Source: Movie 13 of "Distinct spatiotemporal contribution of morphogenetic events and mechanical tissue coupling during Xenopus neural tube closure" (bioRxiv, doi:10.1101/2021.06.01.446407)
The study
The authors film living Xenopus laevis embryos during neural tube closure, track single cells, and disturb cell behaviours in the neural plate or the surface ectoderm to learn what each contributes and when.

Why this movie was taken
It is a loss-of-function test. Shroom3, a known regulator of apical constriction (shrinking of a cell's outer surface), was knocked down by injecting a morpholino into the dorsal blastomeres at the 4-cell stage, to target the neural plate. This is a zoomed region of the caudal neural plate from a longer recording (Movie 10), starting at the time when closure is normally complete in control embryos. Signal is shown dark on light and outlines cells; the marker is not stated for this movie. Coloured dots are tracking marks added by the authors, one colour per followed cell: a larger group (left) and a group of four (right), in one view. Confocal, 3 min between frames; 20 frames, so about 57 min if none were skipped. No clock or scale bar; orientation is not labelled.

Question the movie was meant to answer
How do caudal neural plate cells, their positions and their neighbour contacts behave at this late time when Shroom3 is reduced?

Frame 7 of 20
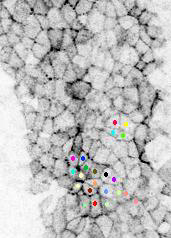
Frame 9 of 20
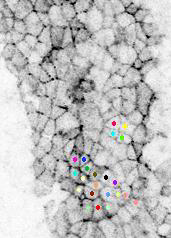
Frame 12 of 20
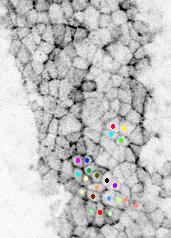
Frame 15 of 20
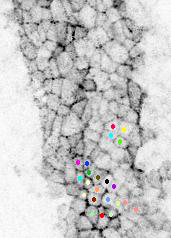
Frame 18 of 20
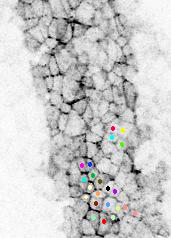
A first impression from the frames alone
A strong transverse line of junctions persists and becomes more compact and branched. Seen: from about frame 7 a heavy line runs across the plate along several cells. It stays recognisable while the plate narrows and looks shorter and more star-like near the end. It is separate from the oblique junction in the notes, which thinned without shortening. Established: multicellular mediolateral actomyosin cables accompany neural plate bending and narrowing in other vertebrates, and contracting ones can form rosettes. Inference: this may be such a cable with Shroom3 reduced.

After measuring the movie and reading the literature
Line of cell borders narrows with its tissue
In one frog embryo with reduced Shroom3, a line of cell borders across the neural plate straightens and stays visible, but it shortens about as much as the surrounding narrowing tissue, so a contracting cable is not shown.

What could not be tested comes first. Force, myosin and depth cannot be judged here: the marker is membrane-GFP, recorded with a 10x objective, and no z-stack is available. The number of cells meeting at the star could not be counted. Everything below concerns one line in one embryo.

The first reader saw a strong transverse line that became compact and branched, and suggested a contractile cable. The line is real and can be followed to frame 20. It is not new at frame 7: the same borders are present earlier as a zigzag and straighten at about frames 6-8. Its darkness fluctuates. It ranks 16th in the field in frames 9-10 and 1st in frames 16, 18 and 19.

A cable that drives narrowing might shorten faster than its surroundings. It did not clearly do so. From frame 7 to 20 the tracked line fell to 0.74 of its length. With the authors' dots masked and four tracking settings it gave 0.70-0.74, and 3-5 of 13 equal spans elsewhere shortened as much or more. Reading the ends by eye gave 0.89 instead, because the right end is not the same point in both readings. A cable shortening at the tissue rate stays possible.

The central piece first seemed to shrink more (0.52). Repeats gave 0.51, 0.65, 0.48 and 0.83, so I withdraw that as a finding. The star in the last frames is visible by eye, and small cells next to it seem to close. Segmentation failed on the vanishing cell, so the closing of small cells is a guess.

Movie 10 is the same embryo and no second morphant was available. The one comparable control, Movie 3, also has aligned multicellular borders by eye, mainly oblique. A rough score put the morphant line above the control maximum in some frames, but the two were not comparable.

The source paper already reports prolonged intercalation in this recording (Suppl. Fig. 2) and, in controls, actin- and Prickle2-rich mediolateral junctions that shrink (Fig. 2). Fig. 5I shows only surface ectoderm for Shroom3 morphants. The nearest paper, PMC6115189, quantifies such junctions shrinking into rosettes in Xenopus; PMC4365487 reports mediolateral cables in mouse and altered rosettes without Shroom3. What remains is a single example of known behaviour under reduced Shroom3. The cable reading is neither shown nor excluded.

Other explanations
(1) Contractile supracellular cable forming a rosette, about 15%. For: straightening, ML orientation, centre near 0.5 in three of five runs. Against: ends move with the tissue; no myosin or actin imaged; no cell count at a vertex. A cable could also shorten at the tissue rate, so it is not excluded.
(2) Crease or overlapping tall membranes at the midline in projection, about 15% as the main cause. For: a streak of dark borders along the midline; 10x NA 0.45 objective. Against: outlines stay continuous. No z data, so untested.
(3) Uneven label: left half brighter than right. Affects darkness, does not explain straightening; about 5% as main cause.
(4) Noise or drift: excluded by persistence over 20 frames and in the Movie 10 copy.

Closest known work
Nearest: PMC6115189 (opened, keyword passages): Xenopus neural plate with membrane-GFP, ML junctions shrink and neighbouring ones shrink together into rosettes (42 junctions, 4 embryos). Same tissue and behaviour; differs in being wild type or PCP-disrupted, and quantified. PMC4365487 (opened, passages): mouse ML actomyosin cables; Shroom3 mutants with larger apices and altered rosettes; fixed tissue. PMC9340557 (opened, passages): published source, intercalation prolonged in Shroom3 morphants. PMC9010020 and PMC10733383 (opened, passages): shroom3 crispants; constricted beside expanded cells. Left as new: only a single late example of an aligned line in a Shroom3 morphant.

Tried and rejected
Extra shortening of the centre (0.52) withdrawn as a finding after repeats gave 0.48-0.83. Watershed areas of small cells: unstable. Thresholded dark length: no clear trend. Line-score comparison with control Movie 3: target 1.7-2.8, control maxima 1.9-2.3, but scale and selection differ, so not a test; it leans towards the morphant line being stronger in some frames. Automatic match to Movie 10 only about 0.6; identity accepted by eye.

